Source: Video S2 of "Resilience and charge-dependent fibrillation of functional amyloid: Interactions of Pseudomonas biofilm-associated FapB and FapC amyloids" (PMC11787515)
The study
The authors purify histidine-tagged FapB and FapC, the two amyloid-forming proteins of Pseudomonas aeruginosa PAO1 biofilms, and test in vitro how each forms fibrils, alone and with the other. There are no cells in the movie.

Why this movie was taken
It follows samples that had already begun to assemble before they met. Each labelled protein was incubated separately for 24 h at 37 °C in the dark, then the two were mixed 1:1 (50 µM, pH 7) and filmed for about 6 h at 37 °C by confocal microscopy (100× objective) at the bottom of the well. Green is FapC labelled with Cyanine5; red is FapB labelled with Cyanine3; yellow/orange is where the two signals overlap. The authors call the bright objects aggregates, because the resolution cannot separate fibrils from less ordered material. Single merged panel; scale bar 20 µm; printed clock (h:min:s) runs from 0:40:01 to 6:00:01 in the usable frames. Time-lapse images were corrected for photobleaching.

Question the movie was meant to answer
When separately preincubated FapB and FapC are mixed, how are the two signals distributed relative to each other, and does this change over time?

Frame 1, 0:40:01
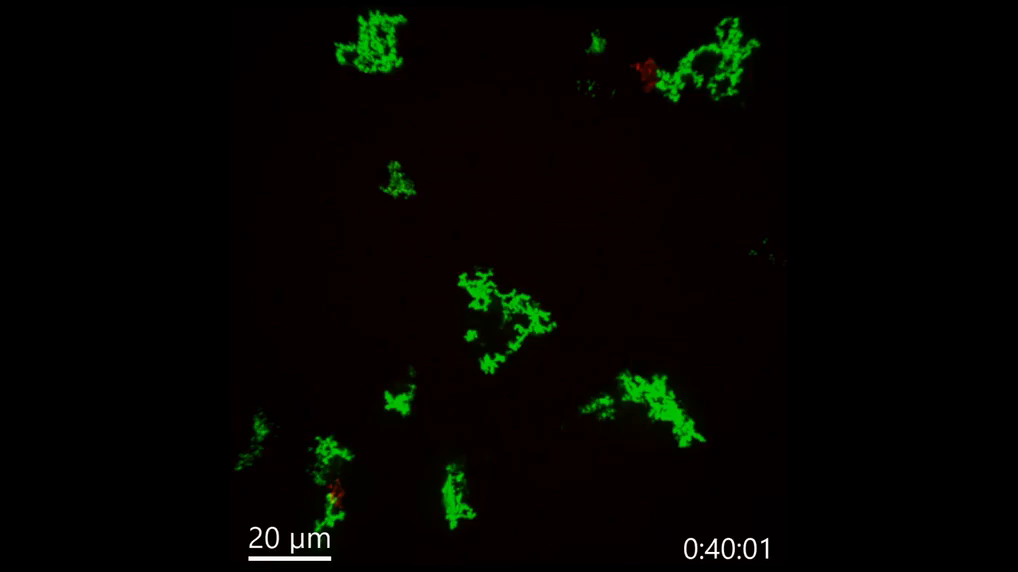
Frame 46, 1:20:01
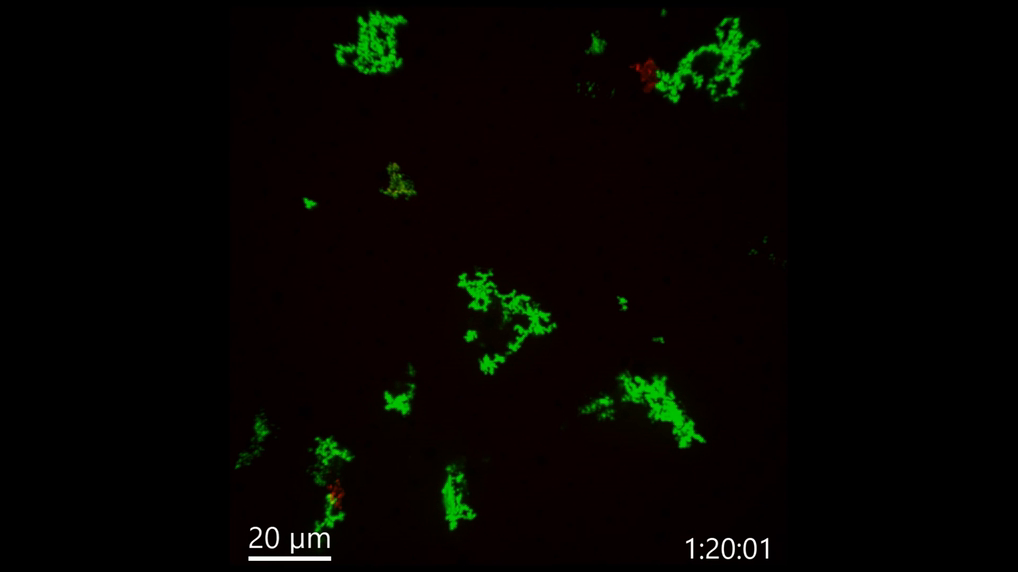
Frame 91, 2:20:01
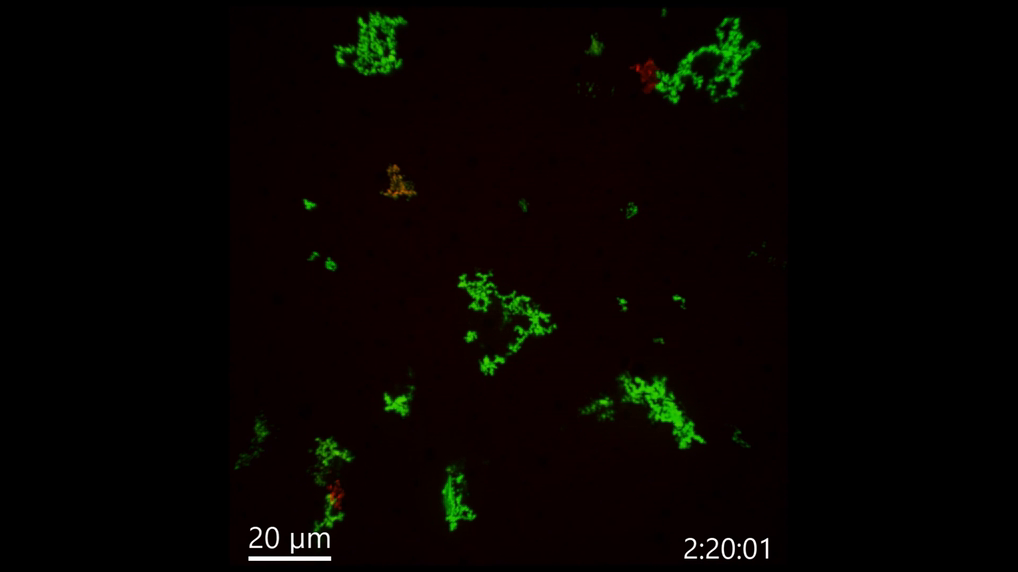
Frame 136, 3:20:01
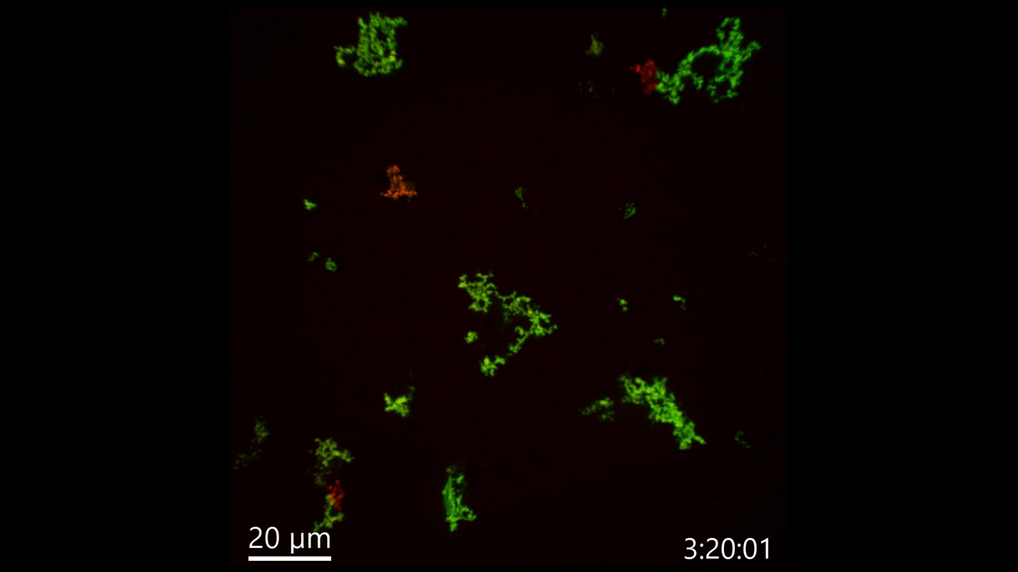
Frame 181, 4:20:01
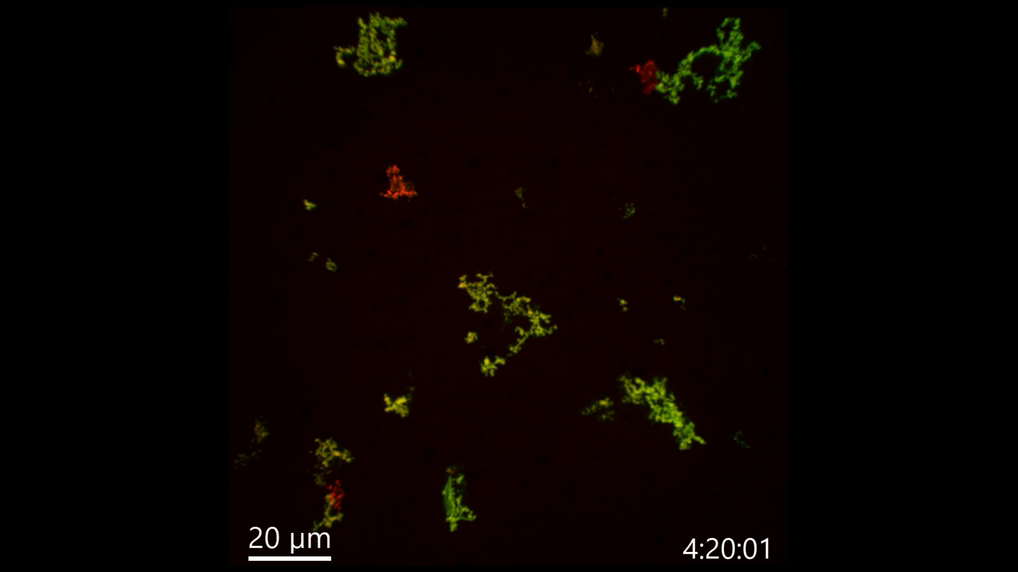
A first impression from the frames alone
FapB may already sit on FapC but be hidden by energy transfer, then unmasked as Cyanine5 fades. Seen: on standing FapC aggregates Cyanine5-FapC signal falls by more than half while Cyanine3-FapB signal rises in place. Outlines do not grow, no FapB clusters arrive, and FapB-only clusters stay nearly constant. Known: Cyanine3 and Cyanine5 are a standard FRET pair, and bleaching the acceptor restores donor signal. Inference: FapB bound within nanometres of FapC could be quenched at first and appear only as Cyanine5 is lost. That would explain the in-place rise, the one-way change, and late-landing FapC that arrives without FapB signal and mixes after repeated scans. It would reverse the time reading, with close co-assembly early rather than gradual recruitment. The notes consider dye conversion but not this route. Weak point: quenching would have to be very strong to hide FapB almost completely.

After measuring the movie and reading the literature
Red signal rises as the green dye bleaches
Aggregates of one bacterial amyloid slowly take on the colour of the other while their own dye fades, and in a second movie aggregates that land hours later arrive without that colour, so the change probably comes from the dyes under repeated imaging rather than slow recruitment; energy transfer and dye conversion cannot be told apart here.

The tests that would settle the mechanism (Cyanine5-FapC alone, local Cyanine5 bleaching, Cyanine3 lifetime) do not exist for this movie. What follows separates a dye-linked rise from a clock-linked rise, not energy transfer from conversion.

The observation holds. In S2 large FapC aggregates lose more than half of their green display signal (111→39, 132→57) while red rises from zero to 50-60. In 4 of 4 large objects the outline does not enlarge, and FapB-only pixels in one cluster hardly change. The red background doubles, so scaling may contribute.

Is this recruitment? S2 alone cannot say. In Video S1 FapC aggregates keep landing for hours. I counted 22 that appeared between steps 10 and 33: 22 of 22 arrived less red than the median of old aggregates, none reached R 20 on arrival, and 20 of 22 passed it later as their green fell. Two never did, although they bleached, and only 4 of 22 land at step 16 or later. So FapC that spent hours in the mixture, or formed late in it, starts green. Among 159 S1 objects present by step 1, faster green loss goes with faster red gain (partial r 0.38, shuffled limit 0.16), a real but weak link; in S2 it is not significant (0.28, n=17).

The paper's endpoint-only controls disagree with each other. Fig S7A, 20 h monomers, is mostly green, unlike the orange movie field. Fig S7B, the control for S2, has several yellow-green clusters, and Fig 7A shows red on FapC at 24 h. Some FapB association is therefore probably real.

Energy transfer would need nearly complete quenching, and Fig 7A shows both dyes bright together. Conversion of Cyanine5 under 642 nm light, with false colocalisation, is documented, and the authors used 640 and 561 nm lasers. Red gained per green lost has similar medians in both movies (0.57, 0.55), as expected if the source is the FapC dye. Against it, published yields are below 6%, gain varies between objects, and one S2 aggregate gains three times more than dim peers.

I give conversion about 47%, FRET unmasking 22%, recruitment 18%, display effects 6%; the remainder is mixtures. Narrowly, in S1 the time of reddening follows time on the glass and, weakly, bleaching; extending this to S2 is inference. The timing of colocalisation in these two movies should not be read as the timing of FapB binding without a Cyanine5-only control. The mechanisms are known (nearest opened paper PMC8246296); only the application is new.

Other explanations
1. FRET unmasking of pre-bound FapB (the finding), about 22%. For: standard dye pair; in-place rise; 22 of 22 late landers less red on arrival; the outlier aggregate. Against: red on standing FapC is near local background at 40 min, so quenching must be near complete; Fig 7A shows both dyes bright together at 24 h (other microscope, display unknown). Untested: no acceptor-bleach, lifetime or sensitised-emission data.
2. Real FapB recruitment as the main cause (authors' reading), about 18%, raised because Fig S7B counts for it in this experiment. For: Fig 7A, Fig S7B, the outlier aggregate. Against: the S1 late landers and Fig S7A, which are the monomer experiment, not S2. A late lander may be newly formed and bind FapB only after landing; the age effect and the bleaching effect are only weakly separated.
3. Rescaling or bleach correction alone, about 6%. For: red background rises in both movies. Against: FapB-only pixels hardly change while FapC goes from 0 to 50-60 in the same S2 frames; late and old S1 aggregates in the same frame differ.
4. Drift or focus: rejected as the cause in S1 by small drift (6 px at most); S2 drift was not measured, but outlines stay in place.

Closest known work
Nearest opened: PMC8246296, far-red dyes including Cy5 blue-convert under 642 nm light and give false-positive colocalisation (EGFR/Tensin2, up to 5.37% conversion). Left as new: only the application, that colocalisation timing in these two Fap movies follows time on the glass rather than time since mixing; the mechanism is not new.
PMC11543600 (opened): 640 nm bleaching correlates with signal on 561 nm excitation; other dyes.
PMC6392149 (abstract only): Hoechst photoconversion distorting recruitment studies; same kind of error, opposite colour direction.
PMC2571114 and PMC2447818 (abstracts only): deliberate acceptor-photobleaching FRET; same principle as the finding.
PMC11787515 (opened): source paper.
PMC8323251: tried, not in the open collection.
No FapB/FapC or curli FRET co-assembly study appeared in checks.

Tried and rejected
Pixel-level red gain against green remaining: its sign is opposite to a bleaching link in S1 (partial r up to +0.92: more green left, more red) and at later S2 steps (up to +0.61). Pixels that gained material (fractions above 1) confound it, so I do not use it, but it did not support my reading.
Age versus green loss versus clock: remaining-green fraction has the smallest CV (0.12 at R=20), but a bounded fraction is compressed; as fraction lost (0.20±0.09) it is no tighter than age. The cohort landing at steps 16-20 needed green to fall to 0.33 before R reached 40, unlike 0.51-0.75 in the others.
Unscanned material at a drifting edge: drift too small; no conclusion.
FRET curve shape: unusable because of clipping.
Steps 39-45 cohort: seemed to leave soon; not used. The a check count has no entries after step 33.

